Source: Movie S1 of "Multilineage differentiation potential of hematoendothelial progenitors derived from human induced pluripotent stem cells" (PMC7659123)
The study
The authors differentiate human iPSCs as a monolayer on Matrigel, without serum or feeder cells. They add the GSK3 inhibitor CHIR99021 for 2 days, then VEGF and FGF2 for 3 days. The day 5 cells, called hematoendothelial progenitors (HEPs), are then tested for which cell types they can form.

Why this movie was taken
To follow day 5 HEPs continuously from differentiation day 5 to day 8, in medium with VEGF, FGF2 and the TGF-β signalling inhibitor SB431542. The text indicates line MUSIi011-A, made from peripheral blood T lymphocytes. It is a single panel from an IncuCyte live-cell imager, in greyscale without fluorescent markers (apparently phase contrast; not stated). One image per hour; the printed clock runs from day 0, 0:00 to day 3, 3:00, and its zero appears to be differentiation day 5. Scale bar 300 µm; field 1.70 x 1.27 mm. No untreated control is shown.

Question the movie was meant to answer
Do the appearance and arrangement of the cells change during culture with the TGF-β inhibitor, and if so, how and when?

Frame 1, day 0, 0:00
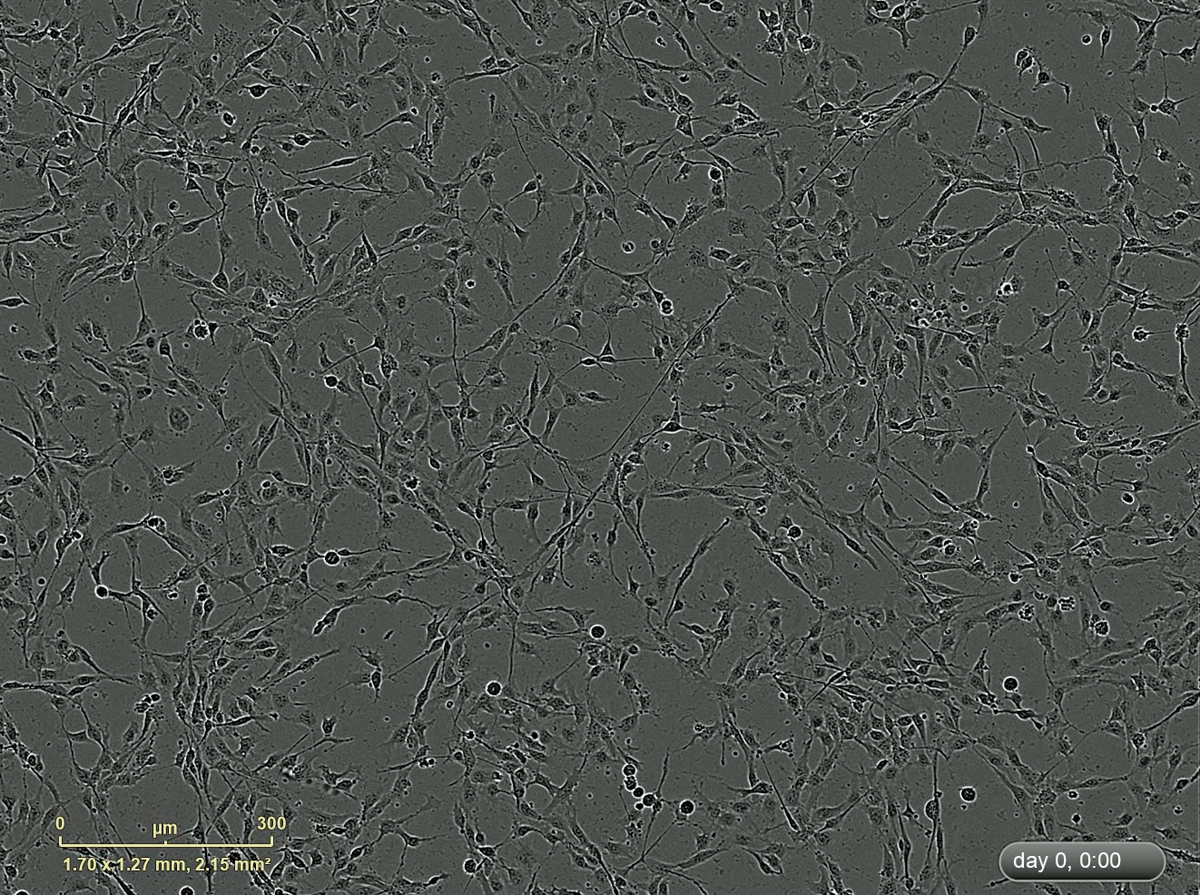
These cells are human iPSC derivatives caught between mesoderm and its vascular and blood-forming descendants. CHIR99021 blocks GSK3, which stabilises β-catenin and pushes pluripotent cells toward mesoderm; VEGF and FGF2 then favour hematoendothelial progenitors, which in other work can give endothelium, blood or mural and mesenchymal cells. TGF-β signalling tends to pull such cells toward a contractile, mesenchymal fate. SB431542 inhibits its type I receptors (ALK4/5/7), so two outcomes are plausible: endothelium, seen as flat cells joined by continuous junctions, or release of round blood progenitors. In a related human embryonic stem cell protocol, SB431542 given on days 5 to 7 raised the yield of CD43-positive blood progenitors (PMC7132876). The movie tests whether shape and arrangement shift, but without markers or an untreated control it cannot prove identity or assign cause to the inhibitor.

At the start the cells are individual and migratory-looking. Most are spindle-shaped or stellate, with long thin processes reaching toward neighbours, and a few are spread flat. They align in loose strands around bare Matrigel, a mesh that resembles early vascular networking but could equally reflect subconfluent mesenchymal cells following one another's tracks. No cohesive sheet exists yet. Scattered round, bright cells are probably dividing, poorly attached or dying; shape alone cannot identify them as blood cells.

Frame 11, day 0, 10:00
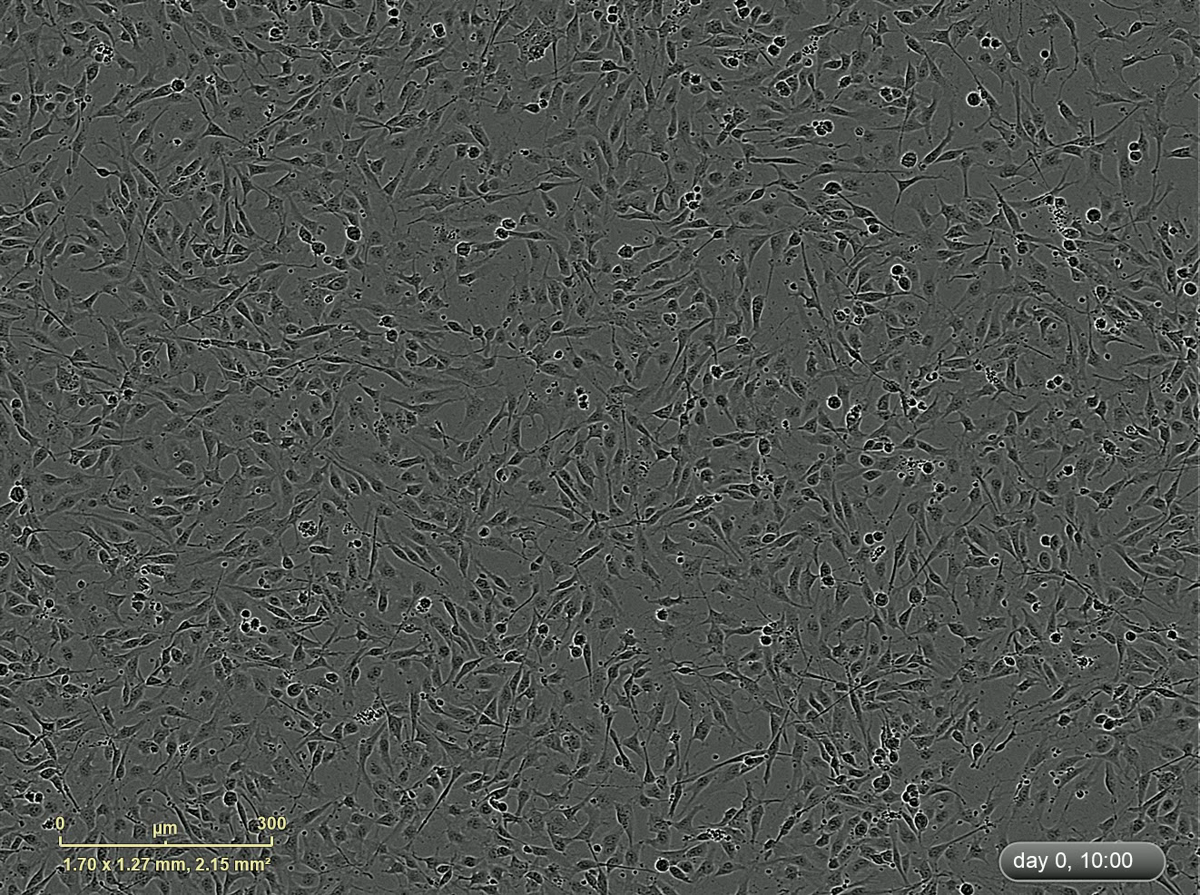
The cells first spread and then appear to multiply. Within the first hour the strands loosen, thin processes broaden and cell bodies flatten, so the bare Matrigel shrinks by roughly a third, although open gaps remain. That is too fast for a change of fate. It more likely reflects cytoskeletal spreading, with Rac-driven lamellipodia and new integrin adhesions, as cells recover from handling or respond to fresh VEGF and FGF2. The initial mesh therefore now looks more like retracted cells than early vascular networking.

The gaps hold for several hours and then close steadily from about six to ten hours. Over the same period round refractile cells become more common, some in tight pairs, while the attached cells become more numerous, shorter and more closely packed. Together these suggest a wave of division, probably driven by growth factors; relief from TGF-β growth restraint could contribute but cannot be separated here. Some knobbly, fragmented clusters are probably dying cells, so death accompanies growth. The cells remain separate spindles and polygons, with no continuous endothelial-like sheet yet.

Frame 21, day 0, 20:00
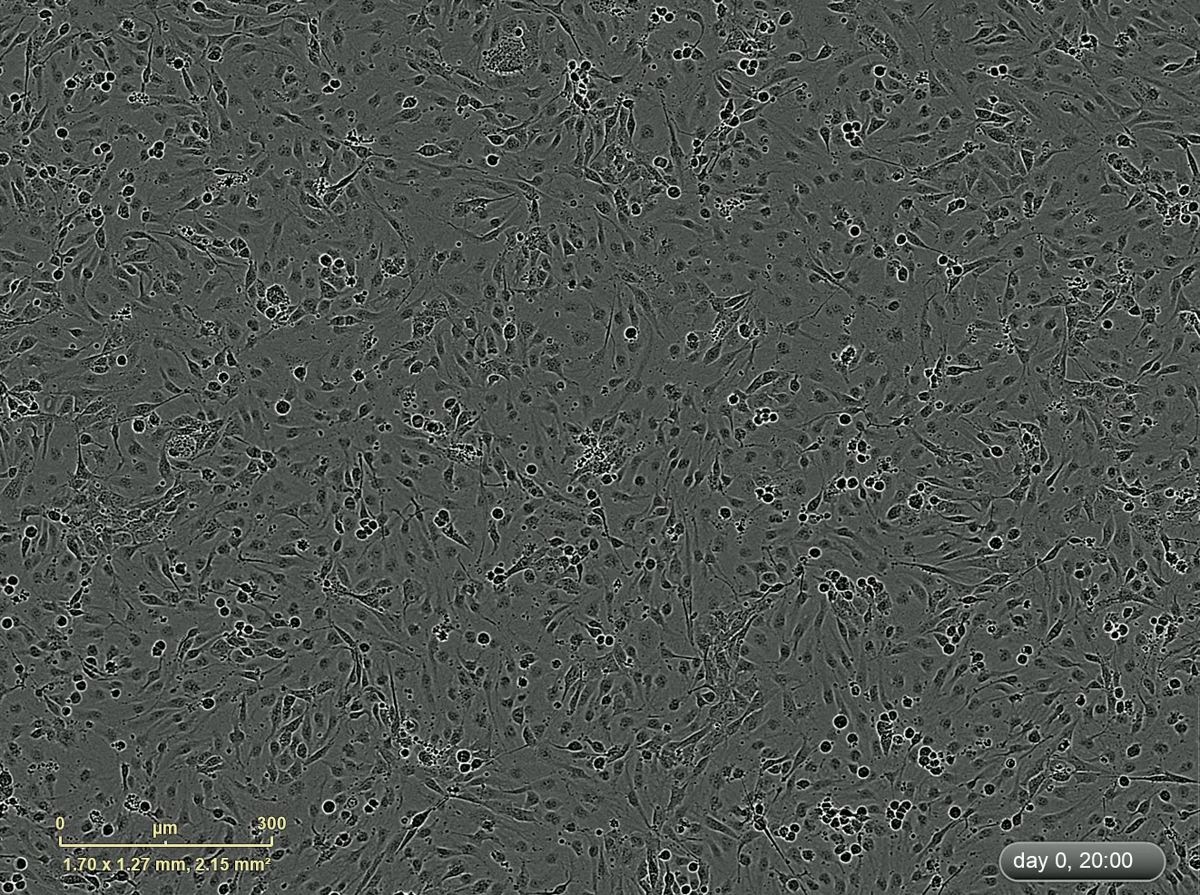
The cells are becoming a near-confluent layer and starting to separate into two forms. Across much of the field they have flattened so far that their edges fade and mainly the nuclei stand out, with little bare Matrigel left. Narrower, thicker spindles persist between them or gather in short ridges. The flattening builds gradually from about 15 hours, slowly enough to involve changed gene expression, such as less contractile actin and more junctional adhesion. This fits TGF-β inhibition with VEGF favouring endothelium, but crowding and spreading could also produce it, and continuous junctions cannot be resolved.

Round refractile cells also increase, and by 20 hours many sit in groups of four or more. Division alone gives singles and pairs, so my earlier emphasis on mitosis is now incomplete: some cells are probably loosely attached, extruded or dying, and early blood-like cells are possible but unproven. Granular debris and a few large, foamy bodies suggest death continues, perhaps with neighbours engulfing remains.

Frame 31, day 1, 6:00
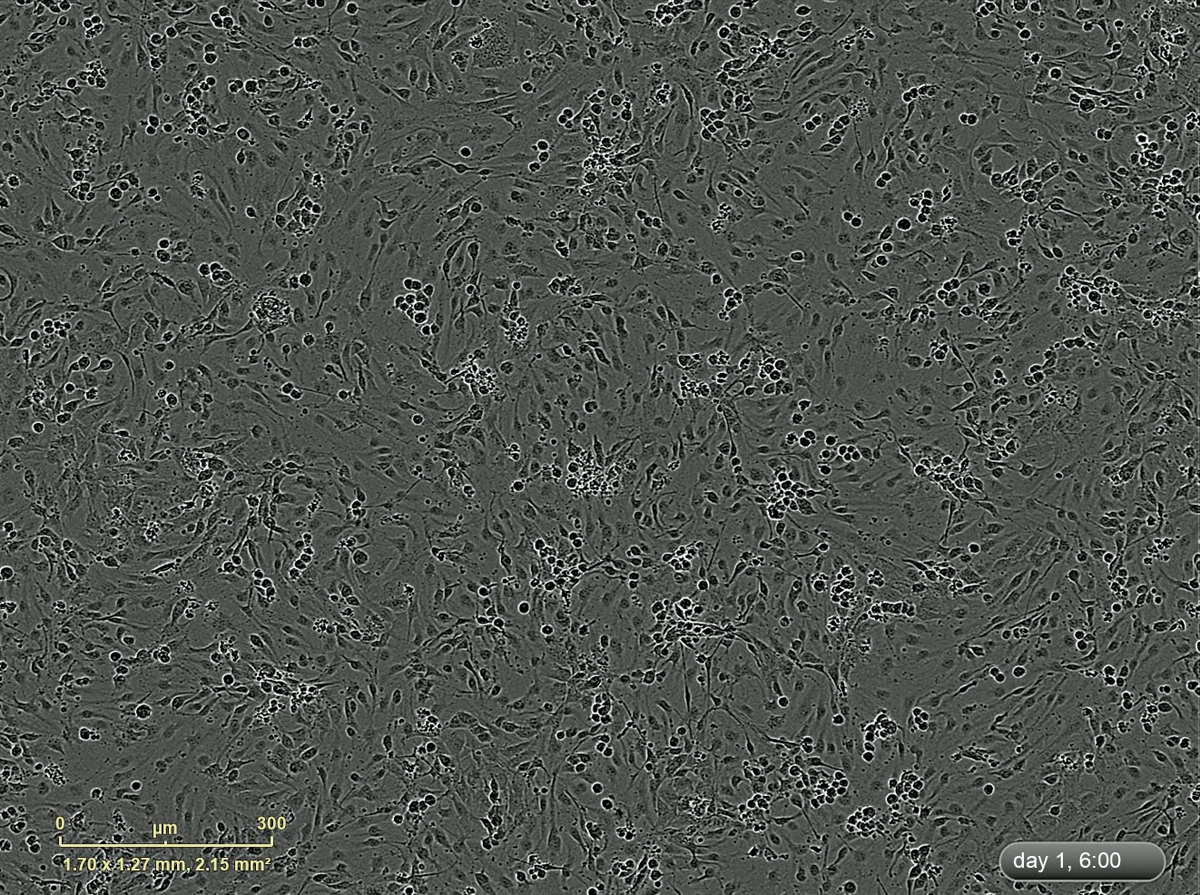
The culture is now becoming two-layered: a flat, adherent layer carrying growing clusters of round, loosely attached cells. Small groups give way over these ten hours to many grape-like clusters, some with ten or more cells. The build-up is gradual, and similar clusters remain in the same neighbourhoods for several hours, whereas mitotic rounding usually lasts about an hour, so division alone cannot explain them. Round cells may be dividing without respreading, being squeezed out by crowding, or sticking together after detachment. Smooth, bright outlines suggest that many are intact; knobbly, granular clusters suggest that others are dying. In other work, haemogenic endothelium releases round blood progenitors in a similar way, but shape cannot establish that here.

Beneath them, the flat cells persist and align locally in sweeping streams, probably through contact guidance in a crowded layer. Many spindles remain, so the population has not converted to a uniform endothelial-like sheet.

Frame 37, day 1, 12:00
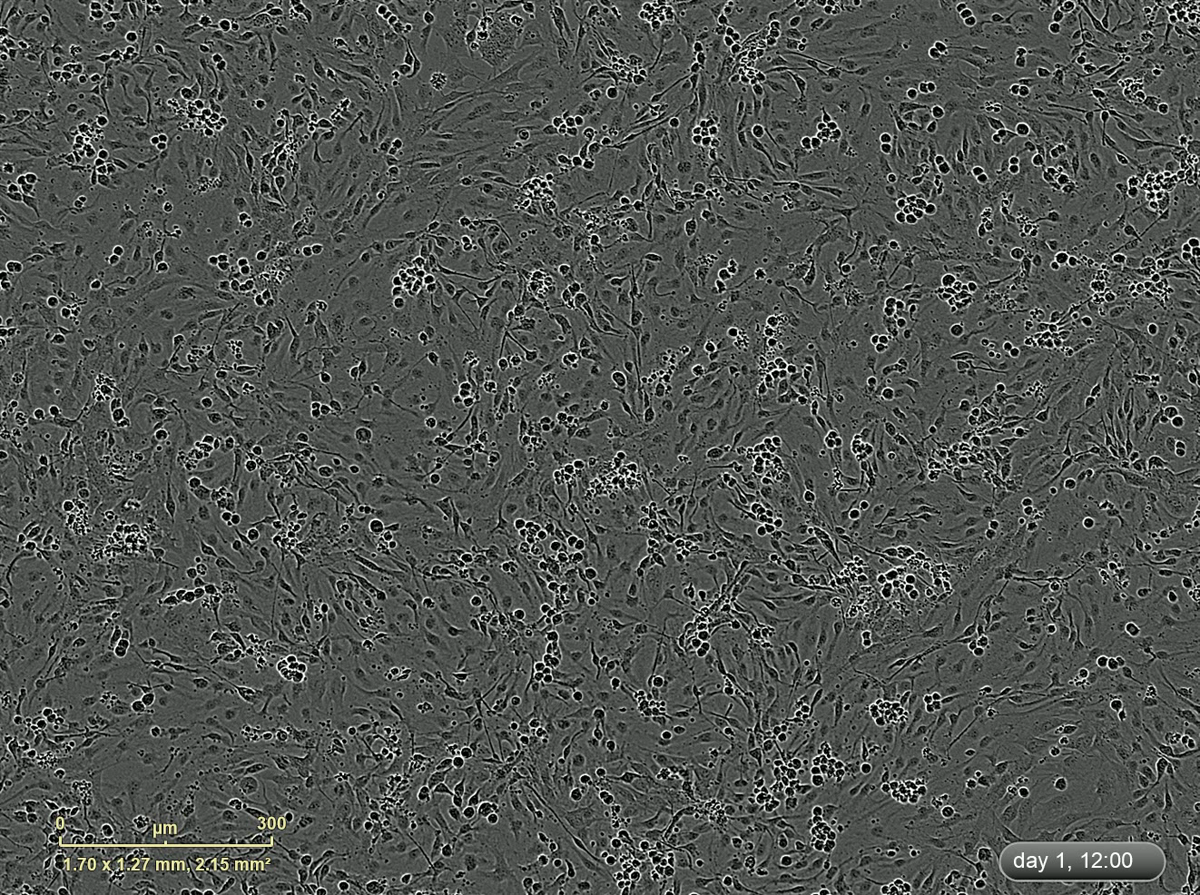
The two-layered state persists, and round cells are still accumulating on it, by roughly a quarter over these six hours. Their clusters differ in stability. Toward the upper middle of the culture one small compact group holds its place throughout, while elsewhere chains form, break up and bunch into compact groups from one hour to the next, and one broad patch of round cells builds up over a band of spindles. This suggests adhesion to neighbours and substrate that is generally weak but strong enough in places to keep a group together. The changing groups could be crawling, carried by the moving layer beneath or drifting in the medium; hourly images cannot separate these. Smooth round cells still sit beside granular, knobbly ones, so survival and death probably continue together, and blood identity remains unproven.

New round cells could come from division, detachment from the layer below, or both; the rise alone does not say which. Beneath them, spindles remain gathered in aligned streams between flatter, sparser areas, with no clear further shift toward a uniform endothelial-like sheet.

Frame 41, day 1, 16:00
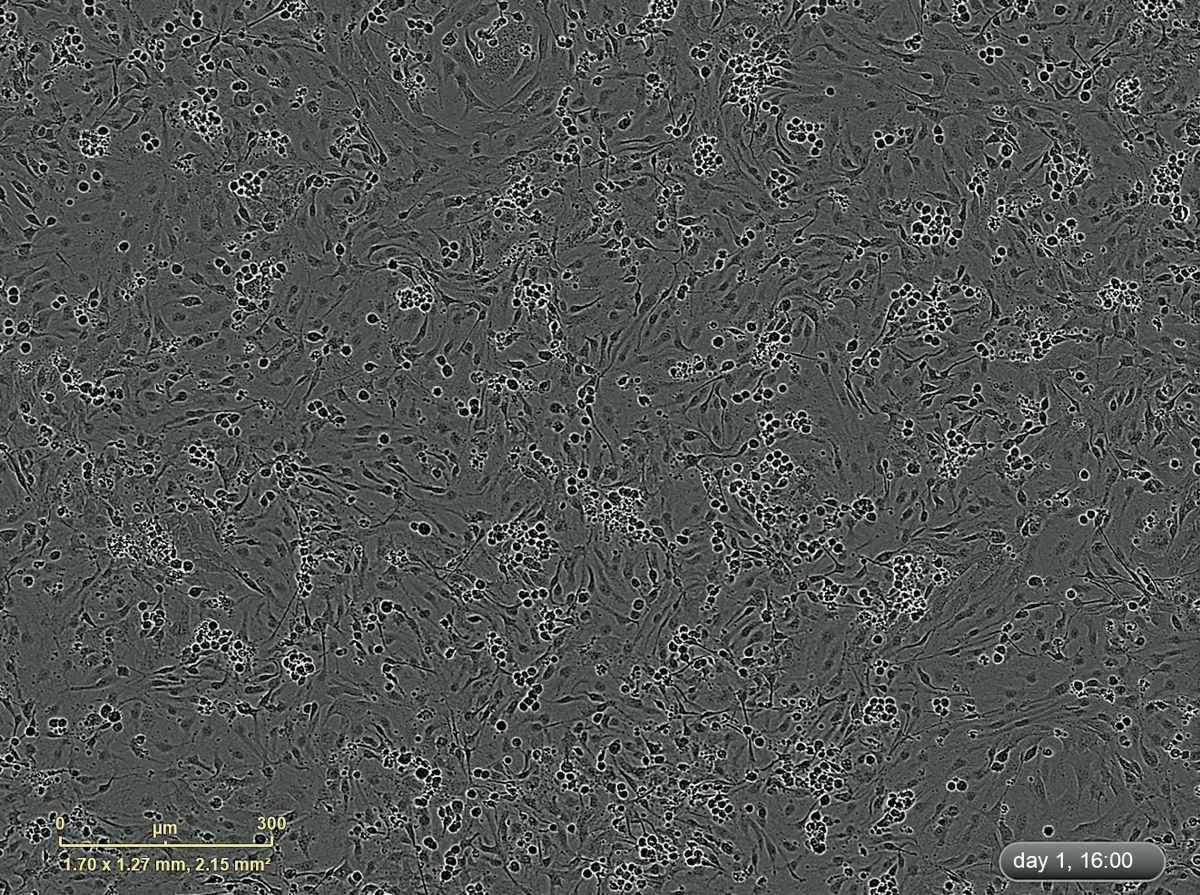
The round cells are mainly consolidating, with at most a small rise in number over these four hours. Several compact clusters stay recognisable from hour to hour, and one gains cells, while a looser chain nearby breaks up and re-forms. Cell-cell adhesion, shared anchorage to the layer below, or division without dispersal could each hold the lasting groups together.

Other groups become more granular. One mixed patch of smooth and knobbly cells condenses into a tight mass of small fragments, probably apoptotic bodies and debris sticking together, though tight packing can also look granular. Smooth clusters persist elsewhere, so the round population probably has more than one fate; neither is proof of blood identity.

The attached cells keep rearranging beneath them. Streams bend into arcs, including around a large, foamy, flattened body, as expected when crowded elongated cells align with neighbours and steer around obstacles. Spindles still mix with flat cells, with no clear step toward a uniform endothelial-like sheet.

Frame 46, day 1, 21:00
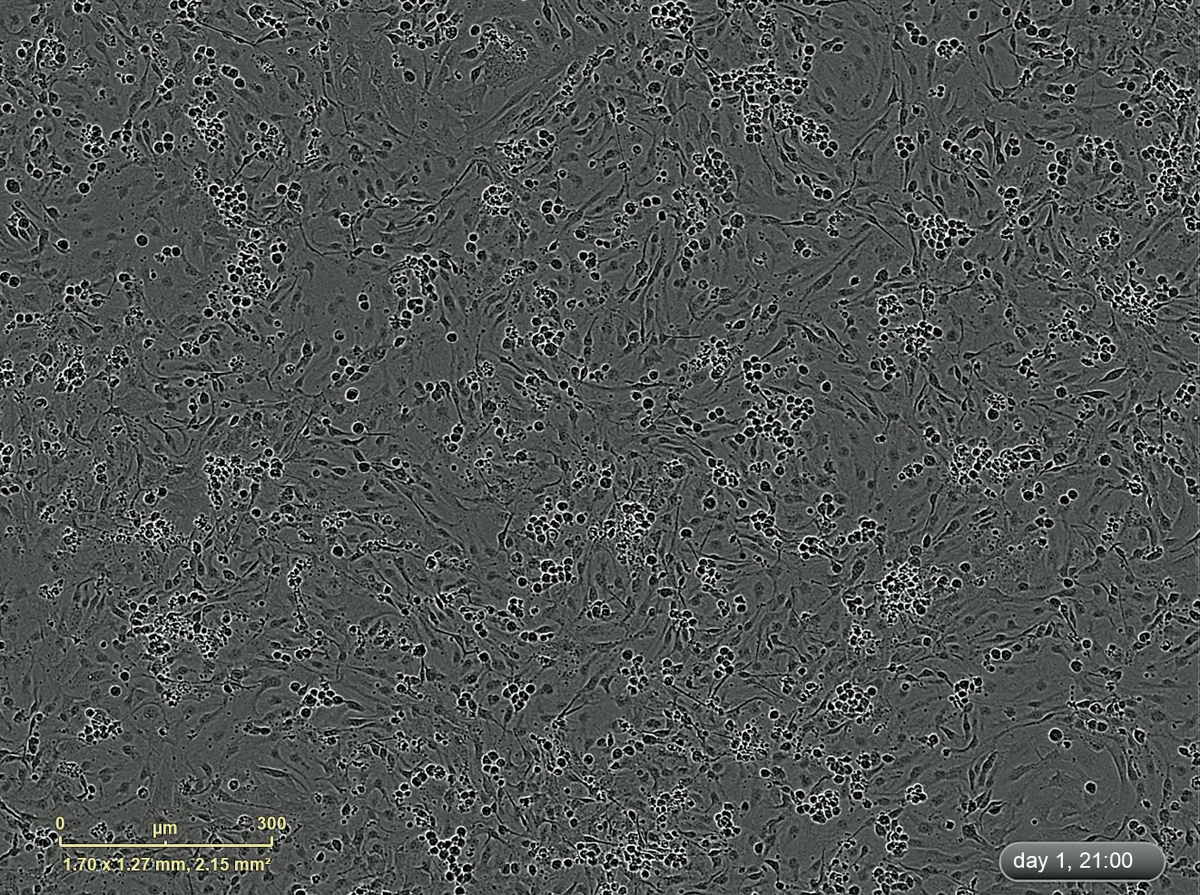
The two-layered culture holds, with round cells still being redistributed and no clear change in their abundance. One compact cluster keeps its place throughout these five hours, while a neighbouring one loosens into two groups. Elsewhere, smooth round cells gather into a broad branching group where a more granular patch had been, probably by local movement and sticking, with some division possible.

Right of the culture's centre, loosely linked round cells pack into a compact cluster that looks granular at 18:00, shows distinct smooth cells again at 19:00, then loosens and splits into smooth and granular pieces by 21:00. A neighbouring cluster also turns more granular and then regains distinct cells. Fragmented cells would not become whole again, so much of this texture probably comes from tight packing and overlap. The persistently knobbly pieces may still be apoptotic. Spindle cells with thin processes reach toward these groups and may be anchored beneath or clearing debris, though engulfment is not resolved.

In the attached layer, broad flat cells form rounded whorls bordered by curving spindles. This suggests local sorting by adhesion and contractility, or crowding-driven alignment; endothelial identity remains unproven.

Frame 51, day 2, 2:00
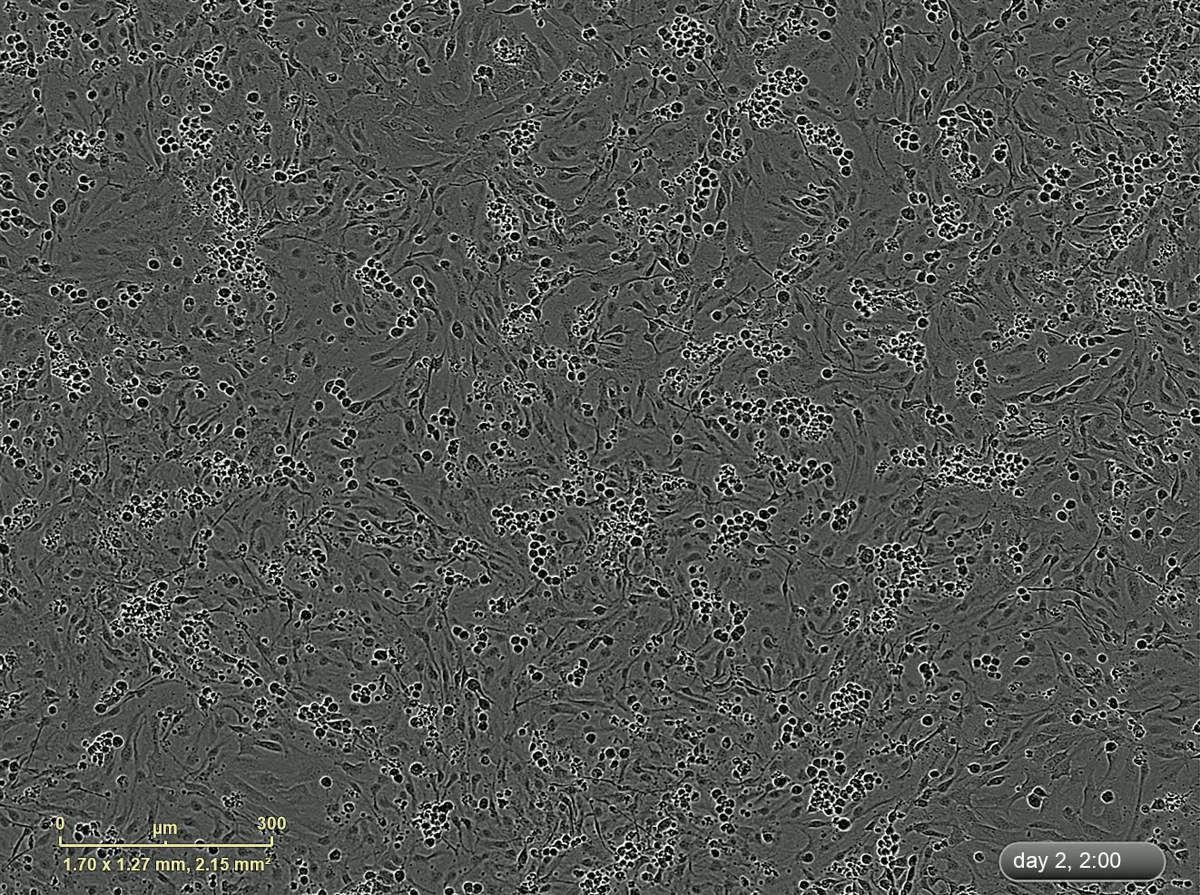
The round cells are increasingly gathered into strands and patches over the spindle-rich tracts, while the broad flat-cell areas beside them stay comparatively free. The branching group noted earlier draws into a tighter strand over about five hours, and with neighbouring chains it now edges a patch of flat cells. The round cells may arise or divide mainly among spindles, hold better to those cells, or be swept off the smoother flat surface; hourly images cannot separate these.

Cell death still runs alongside this. A loose, mostly smooth group in the middle of the culture passes through chains and then packs together, with small knobbly bodies appearing among intact-looking cells, as expected if apoptotic fragments stick to survivors. A granular mass nearby persists for all five hours, so clearance by neighbours is slow or matched by new death.

The attached layer keeps its mixture of flat whorls and curving spindles. Its local sorting therefore lasts, but it shows no clear new step toward a uniform endothelial-like sheet.

